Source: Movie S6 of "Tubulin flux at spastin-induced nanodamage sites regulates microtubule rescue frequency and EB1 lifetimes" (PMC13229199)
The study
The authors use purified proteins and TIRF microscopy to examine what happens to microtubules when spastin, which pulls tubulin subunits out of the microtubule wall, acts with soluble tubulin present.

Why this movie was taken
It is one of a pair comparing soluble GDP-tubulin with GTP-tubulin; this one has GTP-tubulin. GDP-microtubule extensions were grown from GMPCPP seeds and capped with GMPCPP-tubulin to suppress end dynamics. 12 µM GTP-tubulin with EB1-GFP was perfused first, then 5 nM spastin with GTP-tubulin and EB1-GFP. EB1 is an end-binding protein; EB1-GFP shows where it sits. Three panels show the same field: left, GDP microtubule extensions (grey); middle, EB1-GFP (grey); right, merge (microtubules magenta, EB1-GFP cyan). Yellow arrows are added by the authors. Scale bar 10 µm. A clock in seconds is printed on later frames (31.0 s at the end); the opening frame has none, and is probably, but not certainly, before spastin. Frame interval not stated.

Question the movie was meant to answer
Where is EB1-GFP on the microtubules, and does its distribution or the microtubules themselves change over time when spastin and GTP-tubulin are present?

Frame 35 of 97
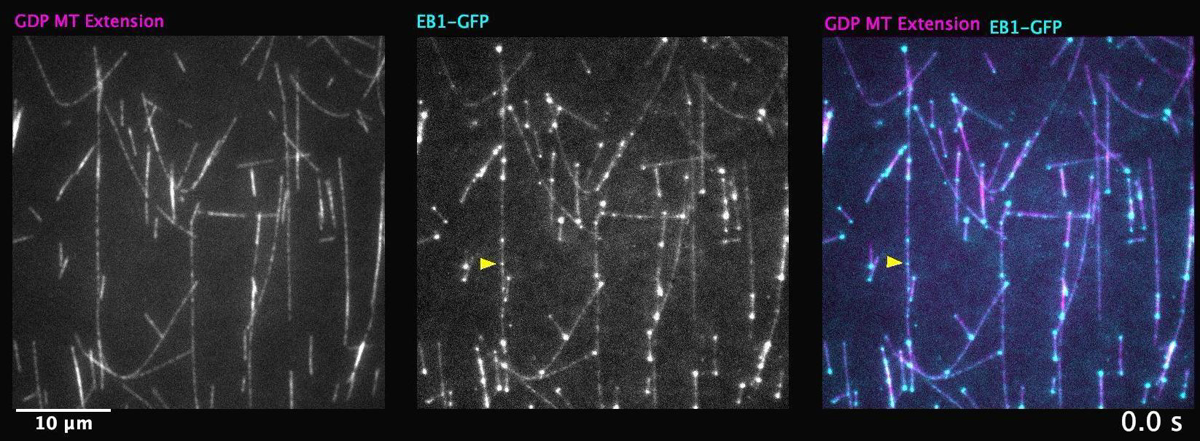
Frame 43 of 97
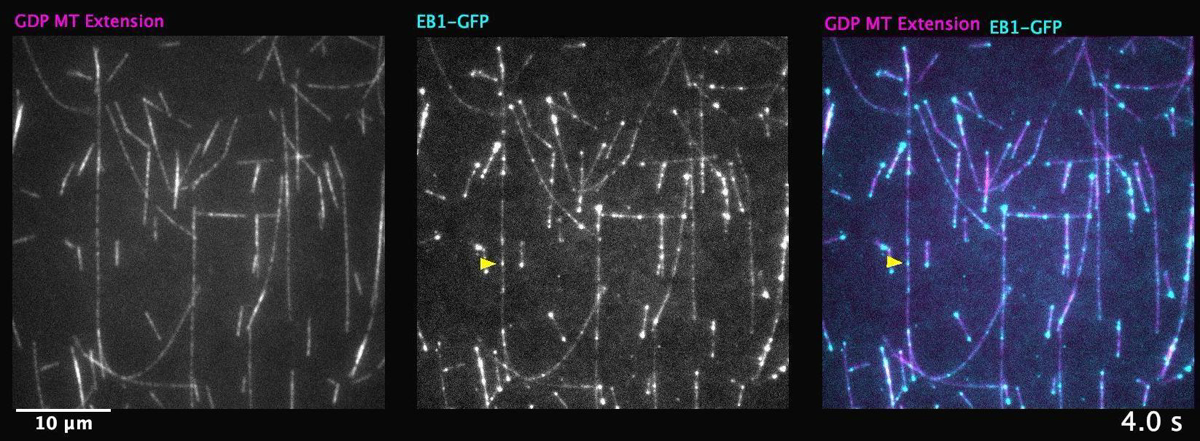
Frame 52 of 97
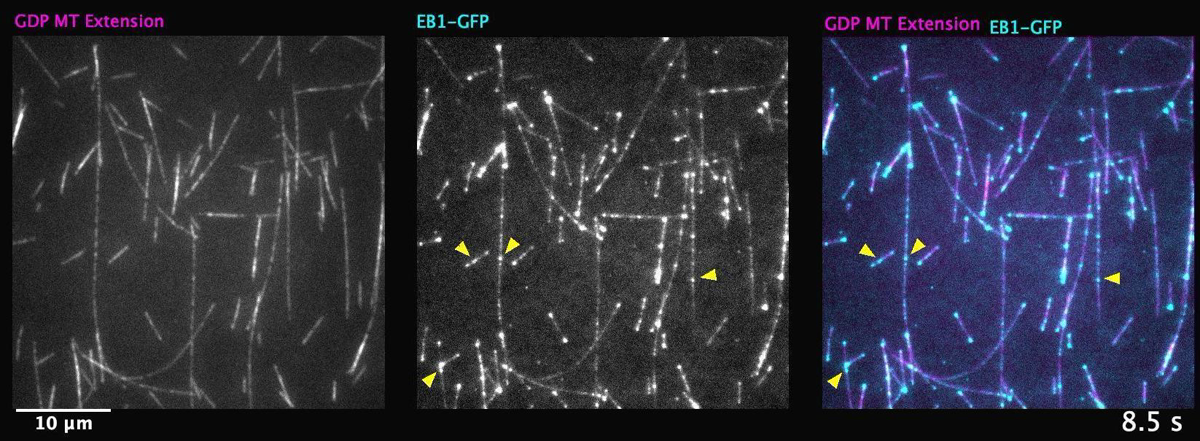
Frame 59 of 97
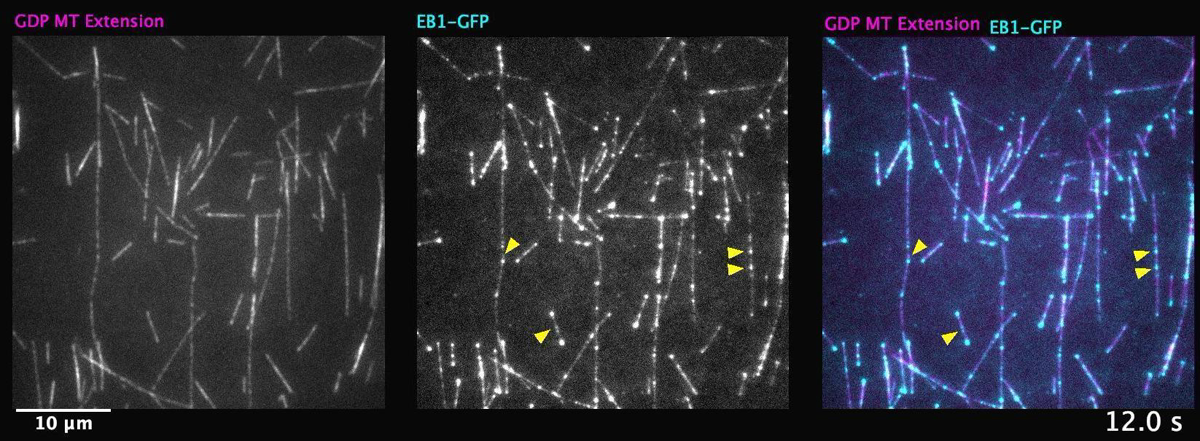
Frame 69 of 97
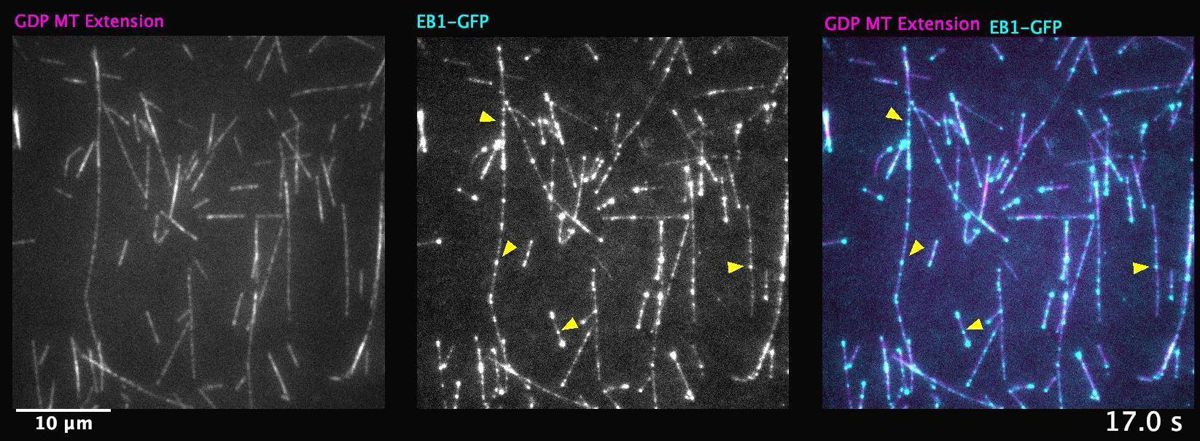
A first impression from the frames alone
EB1 spreads from ends to many discrete sites inside continuous shafts once spastin and GTP-tubulin are present. Seen: before spastin (frames 5-11) EB1 sits mainly at ends, with only faint flicker on shafts. At 0.0 s a few spots lie within shafts; by about 20-31 s many shafts are beaded with EB1. The earlier notes give a roughly doubled EB1-to-tubulin signal on the first shaft between the first 10 s and 20-28 s. Known: EB1 prefers GTP-like lattice to mature GDP lattice. Inference: spastin removes subunits and soluble GTP-tubulin refills the gaps, so a severing enzyme renews the lattice and creates new binding sites for end-binding proteins far from ends. EB1 might instead recognise opened or deformed lattice, or exposed protofilament edges.

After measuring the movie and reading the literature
Severing enzyme plus GTP-tubulin brings EB1 onto shafts
When the microtubule-cutting enzyme spastin works in the presence of fresh GTP-tubulin, the end-binding protein EB1 collects in many spots along microtubule shafts. This is real in the movie (7 of 8 shafts matched over 20 s gained EB1), and it is the result that the source paper already reports and plots.

Not testable first: there is no movie of EB1 with GTP-tubulin but no spastin for the same time, none with ATPase-dead spastin in vitro, and none that labels new tubulin and EB1 together. The cause is therefore taken largely from the paper's controls, not from this movie.

Microtubule shafts are mostly GDP-tubulin, and EB1 normally marks ends, where tubulin is still GTP-like. The first reader saw EB1 appear at many sites inside shafts when spastin and GTP-tubulin were present. That is seen: before spastin 2 of 19 shafts exceed the pre-spastin 90th percentile for EB1, and at 20 s 17 of 17 do. Following the same shafts from 0-1 s, 7 of 8 gained EB1 by 20 s and 7 of 7 by 30 s. The field mean went from 28 before spastin to 73 at 20-28 s, about 2.6-fold. Within the post-spastin clip, background was flat and tubulin fell about 7%, so bleaching and display scaling do not explain it. The before/after step is less secure, because the background differs between clips.

'Spreads from ends' should be dropped. Total EB1 and very bright pixels both rose, so EB1 is added along shafts. Some shafts also break.

In the GDP-tubulin control, raw EB1 rose in only 1 of 8 shafts from before to 20 s. Against this, EB1/tubulin rose in 4 of 4 shafts within its post clip (6 of 8 from before), because tubulin was being lost. A second GTP-tubulin movie repeats the rise, from about 13 to 32 after spastin and 52-54 at the end. In movies without EB1, labelled GTP-tubulin fills shafts and GDP-tubulin does so far less.

The source paper reports exactly this: about threefold with GTP-tubulin, none with GDP-tubulin, in Fig. 1E-F, citing this movie. It then separates nucleotide from damage with GTPase mutants and shows that severing-dead spastin does not recruit EB1 in cells. It credits EB1 recognition of repair sites to a 2018 paper I could not open.

The edge-binding rival has support in other damage systems and may add to loading, but the GDP result and GTPase mutants speak against it as the main cause. The finding is sound, already explained and adds nothing of substance. My claim covers the shafts counted in S6, plus one repeat.

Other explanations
1. EB1 reads open lattice or exposed protofilament edges, not nucleotide. About 5% as main cause; partial contribution not excluded. For: reported for otherwise damaged microtubules (PMC6742484; PMC10883673). In S5, EB1/tubulin rose in 6/6, 4/4 and 2/2 matched shafts within the post clip and in 6/8 from before to 20 s. Against: that S5 ratio rises because tubulin is lost and because the first post frames are brighter in tubulin; raw EB1 rose in only 4/6, 1/4 and 0/2, and the field ratio ends near where it began (0.74 before, 0.71 at 20-28 s). GTPase mutants set EB1 lifetime. GDP damage may break before EB1 can be seen on it.

2. Scaling, bleaching or focus. About 2%. Against: flat background and near-stable tubulin in the S6 post clip. The step between clips cannot be separated from a scaling change.

3. Slow EB1 equilibration after perfusion without active spastin. About 1%. For: no time-matched no-spastin run. Against: steady pre-spastin frames, K388R negative in cells, undamaged microtubules rarely show events.

4. Spots are ends of overlapping or cut microtubules. Minor contributor. For: fragments appear. Against: ends and crossings excluded, and per-shaft medians rose.

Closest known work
PMC13229199 (source; opened) is the nearest: same movie, observation and explanation, with statistics. Nothing of substance is left as new; a half-second time course with a plateau near 20-30 s is only extra detail.

Vemu et al. 2018 Science 361 (source's ref. 16; not in the open collection, a check, not read): credited by the source with extraction, GTP-tubulin repair and EB1 recognition of repair sites.

PMC6742484 (passages read): EB1 binds disrupted lattice. Same: EB1 on damaged shafts. Differs: no spastin, structural explanation.
PMC10883673 (passages read): DARPin lowers Mal3 binding on calcium-damaged GMPCPP microtubules. Differs: no severing enzyme.
PMC7280784 (keyword search; abstract): lattice repair with CLASP; the EB search returned references only.

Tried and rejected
A check returned no output and was replaced by; a check crashed and was replaced by a check. Redistribution from ends: rejected. Bleaching and scaling: rejected within the post clip only. Kymograph correlations not used as lifetimes. S12 frame 27 is a title card and its value was ignored. EB1/tubulin ratio in S5 is not used as evidence for EB1 gain, as tubulin is being lost. The S5 and S6 puncta counts before spastin (7.3 and 3.7 per 100 px) are not comparable between movies, because contrast differs. S11 and S7 not opened.

